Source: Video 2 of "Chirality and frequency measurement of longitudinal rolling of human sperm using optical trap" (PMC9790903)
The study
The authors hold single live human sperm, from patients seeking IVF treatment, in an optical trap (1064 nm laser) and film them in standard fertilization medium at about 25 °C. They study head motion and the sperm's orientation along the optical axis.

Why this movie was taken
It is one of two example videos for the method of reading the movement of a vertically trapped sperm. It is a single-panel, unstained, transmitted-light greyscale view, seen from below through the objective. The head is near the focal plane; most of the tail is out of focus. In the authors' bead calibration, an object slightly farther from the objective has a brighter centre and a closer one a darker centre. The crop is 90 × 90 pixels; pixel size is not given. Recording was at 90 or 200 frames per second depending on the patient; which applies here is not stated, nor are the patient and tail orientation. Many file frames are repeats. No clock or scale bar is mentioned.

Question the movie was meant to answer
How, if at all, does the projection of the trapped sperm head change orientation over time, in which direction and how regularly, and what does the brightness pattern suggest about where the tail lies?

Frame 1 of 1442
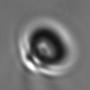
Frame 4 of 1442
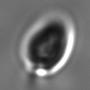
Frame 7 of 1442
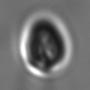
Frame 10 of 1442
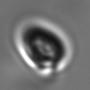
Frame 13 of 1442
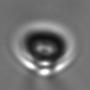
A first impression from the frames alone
The head spins while its lean stays nearly fixed in the laboratory frame. Seen: the notch and streak stay on broadly the same side while the oval turns past them, sitting at a narrow end (frames 4, 371), on a broad flank (13, 124, 250) and in between (10, 83, 289). Inference: the cell rolls about a leaning axis that hardly precesses, so roll and precession are largely uncoupled. If the tail base leans with it, the neck or tail must accommodate the fixed lean on each turn. Something must fix the lean direction: trap asymmetry, laser polarisation, a nearby surface, flow, or a mean bend of the flagellum.

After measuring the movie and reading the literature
Trapped sperm head spins while leaning one way
In two of three rolling human sperm filmed in a laser trap, the head spins tens of times while the blurred tail base keeps pointing to one side of the image; why that side is held was not tested and may be the instrument.

What could not be tested comes first: nothing in these files rotates the lamp, the chamber or the laser polarisation, so what holds the lean is unknown.

What is seen is clear. A human sperm head held by a laser spins while the place where the tail leaves it stays on one side of the picture. I tracked the blurred neck and tail just outside the head, which depends less on the oval's shape than the rim does. Over 51-57 turns it points to -105 degrees with a spread of 17 degrees in the 288 strongest frames, and of 21 degrees in all 442 frames with any streak. Seen from the turning head it points everywhere (R 0.22 against 0.96). The first reader's observation stands, although much of the rim they noticed simply follows whichever flank faces down.

The lean is fixed in direction, not in amount. Once per turn the streak strengthens and fades while the head centre makes a small circle. In one stall the head stands near upright and the streak disappears, so its direction cannot be followed; afterwards the old lean returns. Outside that single event, weak lean did not go with slow rolling; the weak trend was opposite.

Of three normally trapped rolling cells in movies, two hold a side: this one, and a tail-down cell turning the other way at +81 degrees. The third, the authors' precession example, does not, nor by eye do the two further cells in Fig 2D-E. Opposite leans for opposite tails fit a slightly tilted trap beam, my leading guess at about 35%, but this is two cells compared after the fact. Wall contact or flow is nearly as likely. Slanted light is less likely but open: both rolling cells have the same bright rim side, and some stall frames remain one-sided, which count for it; the stuck and precessing cells have other bright sides, which counts against it. A body-fixed tail bend would turn with the cell, provided that the tail rolls with the head.

The paper appears to show this cell in Fig 2B and mentions precession as a possible extra motion, but neither states nor plots the fixed lean. I opened two other trapped-sperm papers and found none in the parts read; precession with wobble is modelled for free sperm. I regard this as a new instance of known motions, useful mainly as a warning that 'vertically trapped' cells may lean.

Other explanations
1) Far tail touching a chamber wall, or flow (about 30%). For: the authors link wall contact to pausing; 1 stall here. Against: near-exact opposition of the two rolling cells would be chance; trap height of this movie is not stated. Untested.
2) Oblique illumination or other optical asymmetry (about 20-25%). For: same rim direction in two movies; opposite tail shifts for tail-up and tail-down are also what it predicts. Against: Video4 and Video5 rim directions differ; bead concentric by eye. Specks in Video3 were inconclusive: two symmetric (0.03, 0.07), one asymmetric (0.60, +102 deg), not matched.
3) Polarisation (about 5%). For: roll steps differ with angle, 33 deg against 50-60 deg. Against: gives no single-sided direction.
4) Body-fixed tail bend holding the lean (about 5%). Would turn with the roll (R 0.22 head frame, 0.96 lab), unless the tail does not roll, which cannot be seen. It remains a natural source of the wobble.
5) File or stroboscopic artefact (below 5%): frames distinct, steps about 38 deg, sense as published.

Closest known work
Nearest: PMC9790903 (opened, source): same cells; roll and precession named as separate motions. Left as new: measured fixed tail-base direction in 2 of 3 rolling movie cells and the once-per-turn wobble. PMC10400645 (opened, large part read): head ellipse angle of trapped sperm; no lean or precession in the part read. PMC3926395 (opened, keyword passages): trapped sperm rotation attributed to laser torque; no lean in passages returned. PMC11809349 (opened, keyword passages): simulated precession with wobble in free sperm; no trap. PMC10729817 (opened, one passage): free human sperm precess with head firmly attached to the tail and turning as a whole. Chow 2017 and Schiffer 2020 known only through the source; not opened.

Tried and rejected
Whole-rim brightness as notch marker: shape-dominated. Front/back of roll from unwrapped oval angle: slips mixed the classes; centroid phase used instead, only moderately coherent with the oval (0.60). Absolute-contrast streak in Video1: contaminated by bright rim (R 0.44), so the dark smear was used, a choice made after seeing its tail is dark. Upright head as proof against illumination: withdrawn, rim still one-sided in several stall frames. Upright head as cause of stalling: not supported outside the single stall. Specks in Video3 as a lamp check: inconclusive.

